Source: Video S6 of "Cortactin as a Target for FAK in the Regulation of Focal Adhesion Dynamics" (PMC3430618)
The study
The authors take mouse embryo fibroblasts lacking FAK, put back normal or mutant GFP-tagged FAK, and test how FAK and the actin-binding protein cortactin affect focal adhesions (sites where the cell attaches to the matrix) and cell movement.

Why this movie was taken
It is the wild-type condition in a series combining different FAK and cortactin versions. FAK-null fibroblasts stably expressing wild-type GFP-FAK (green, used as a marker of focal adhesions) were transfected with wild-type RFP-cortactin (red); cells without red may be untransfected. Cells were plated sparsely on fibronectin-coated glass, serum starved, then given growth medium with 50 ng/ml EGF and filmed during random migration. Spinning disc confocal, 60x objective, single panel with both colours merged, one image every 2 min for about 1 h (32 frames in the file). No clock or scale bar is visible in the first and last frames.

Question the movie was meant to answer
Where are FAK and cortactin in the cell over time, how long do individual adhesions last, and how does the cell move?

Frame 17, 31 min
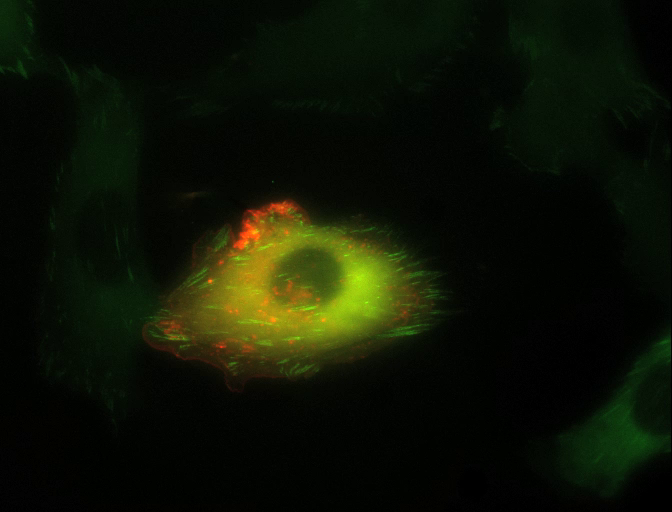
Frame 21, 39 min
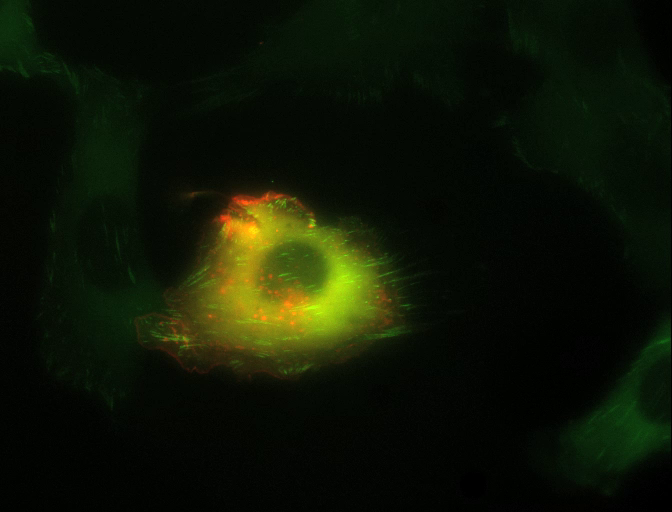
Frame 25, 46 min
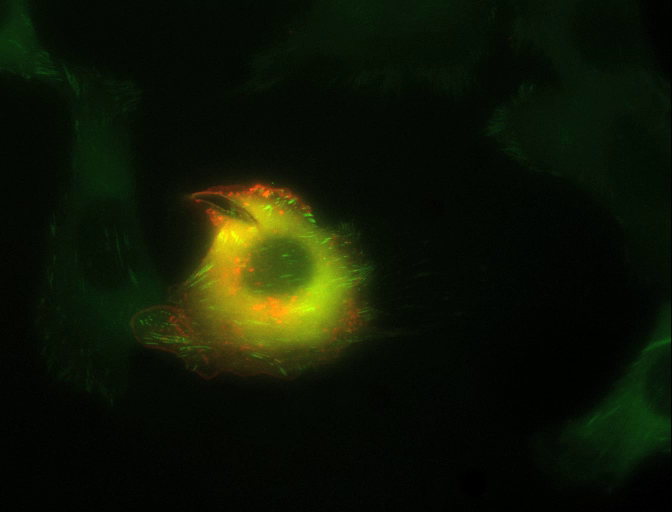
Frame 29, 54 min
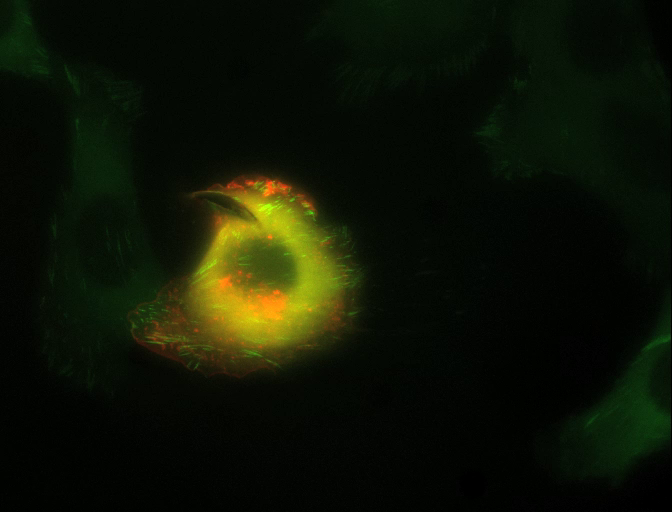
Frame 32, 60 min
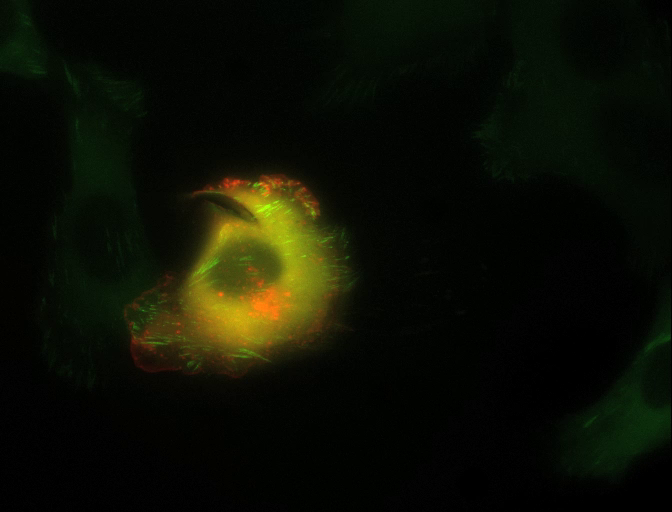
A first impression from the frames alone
The nucleus slides past a cortactin cluster that stays almost fixed over the glass. Seen: from about 45 to 60 min the nucleus moves toward the broad end by roughly half its length. The dense cortactin cluster moves only a small fraction of that, so it goes from below the nucleus to its trailing side. A stationary speck of debris above the cell shows little stage drift. The notes treat the cluster as mobile perinuclear endosomes, but its centre is closer to stationary while its outline changes. Inference: the cluster may be held at the cell centroid, for example around a centrosome or Golgi, while the nucleus is pulled forward. It could also be a ventral cortactin structure fixed to the matrix, such as invadopodia-like actin. These readings differ strongly, and neither fits free vesicles or cargo tied to the nucleus.

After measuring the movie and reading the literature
Nucleus slides past a slow cluster of cortactin
In the last quarter hour of this movie the nucleus of one crawling fibroblast moves about half its own length while the core of a bright cortactin cluster beside it moves about a quarter as far or less; what the cluster is and why it lags were not tested.

The tests that would say what this cluster is, its height and its organelle markers, cannot be run on a single-plane two-colour movie. What follows separates the motion, which is measured, from its cause, which is not.

In one cell, over frames 24-32, the right end retracts and the nucleus moves left by 38 pixels, about half its own length, at 2.4-2.5 px/min by three fits. The core of the bright cortactin cluster moves 0.3-0.7 px/min across four thresholds and not measurably in a red/green ratio image. A search box following the nucleus still gives only 0.7 px/min. Neighbours shift by about 1 px or less in x and adhesions under the nucleus by 3 px. One measurement goes the other way: all excess red around the nucleus, measured in a region that follows it, shifted 17 px. The compact core lags; the wider dot population may not.

The first reader offered two readings. 'Held at the cell centroid' is not supported: both measured centroids moved about 20 px, further than the core. 'Fixed to the matrix' is not settled. The cluster pattern rearranges more than GFP-FAK adhesions do (correlation 0.37-0.73 against 0.84-0.89), but red at adhesions persists even less (0.28-0.45), so this is a weak argument. Earlier tracks disagree: one has the cloud moving left faster than the nucleus, the other much slower.

I favour, at about even odds, vesicles gathered at a juxtanuclear centre such as the centrosome/Golgi region, which lags a moving nucleus. That rests on appearance and on other papers: cortactin on early endosomes and EGF cargo going to the perinuclear region (PMC3098849), and centrosomes lagging nuclei by 7-15 minutes in glioma cells (PMC3972233).

One of five other movies gives a weaker repeat: in S12 the nucleus moves 21 px and a cluster 5 px over frames 13-22, before the cluster breaks up. S11 is ambiguous; S7-S9 show no compact cluster by eye.

Neither the text passages found nor Figs 6, 8 and 9 report the cluster or the sliding. The paper took cell trajectories from nuclear position; in this window nucleus and cell centroid moved 38 and 21 px, in one cell.

The motion is real, the interest modest: one clear unreported example of behaviour already described with labelled centrosomes. Z-stacks with centrosome, Rab11 and F-actin labels would decide.

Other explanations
1. Ventral cortactin-actin structure fixed to the matrix, about 18%. For: core speed in frames 24-32 similar to adhesions; red pattern more persistent than red at adhesions. Against: dots are round and rearrange, pattern less persistent than GFP-FAK adhesions (a different channel), possible earlier drift (contradicted in part by). Not excluded.
2. Unrelated vesicles passing through one place with no organising centre, about 20%. For: rearrangement between 2-min frames; a second hot spot left of the nucleus in frames 26-29 that is gone later; whole dot population shifted -17 px. Against: one compact peak stays within several px over the window.
3. Cargo tied to the nucleus: not compatible with the core track in frames 24-32.
4. Thickness, haze, saturation or search-box bias, about 7%. Against: ratio image, four thresholds and a nucleus-following box all give slow motion.
5. Overexpressed RFP aggregates or lysosomal RFP as the identity of the dots, about 5%; untested.
6. Stage drift: excluded in x by neighbours.

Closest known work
Nearest opened: PMC3972233. In C6 and U87 glioma cells the centrosome is most often behind the moving nucleus, with mean lag on reversal of 15 and 7 min. Same: a juxtanuclear centre can be left behind by a moving nucleus. Differs: labelled centrosome, glioma cells, no cortactin.
PMC3098849 (opened): cortactin and Arp2/3 on early endosomes; needed for sorting of EGF cargo and transport toward the perinuclear region. Differs: HeLa, no nuclear movement.
PMC9179490 (abstract only): centrosome preferentially rearward of the nucleus in migrating Dictyostelium.
PMC8047104 (abstract only): endosomal WASH and the centrosome.
Gomes, Jani and Gundersen 2005 (not opened; reference 41; content from memory): in fibroblasts the nucleus moves while the MTOC stays near the centroid.
Left as new: only that a live cortactin cluster in a fibroblast shows the same relative motion, in one clear case.

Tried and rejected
First segmentation and the five-movie tracker gave no output, so S7, S8, S9 were judged by eye. Stage drift, thickness (ratio image) and search-box bias were tested and do not explain the core track. 'Held at the cell centroid' was tested with two centroids and not supported. 'Fixed to the glass' was tested by pattern persistence and by extending the track back: neither decides, because the same-channel control decorrelates more than the cluster and the two early tracks disagree. My earlier wording that both tests argued against a fixed structure was too strong. Searches 24-26, 31-33 and 37 returned no title or abstract about cortactin puncta tracked against a moving nucleus.

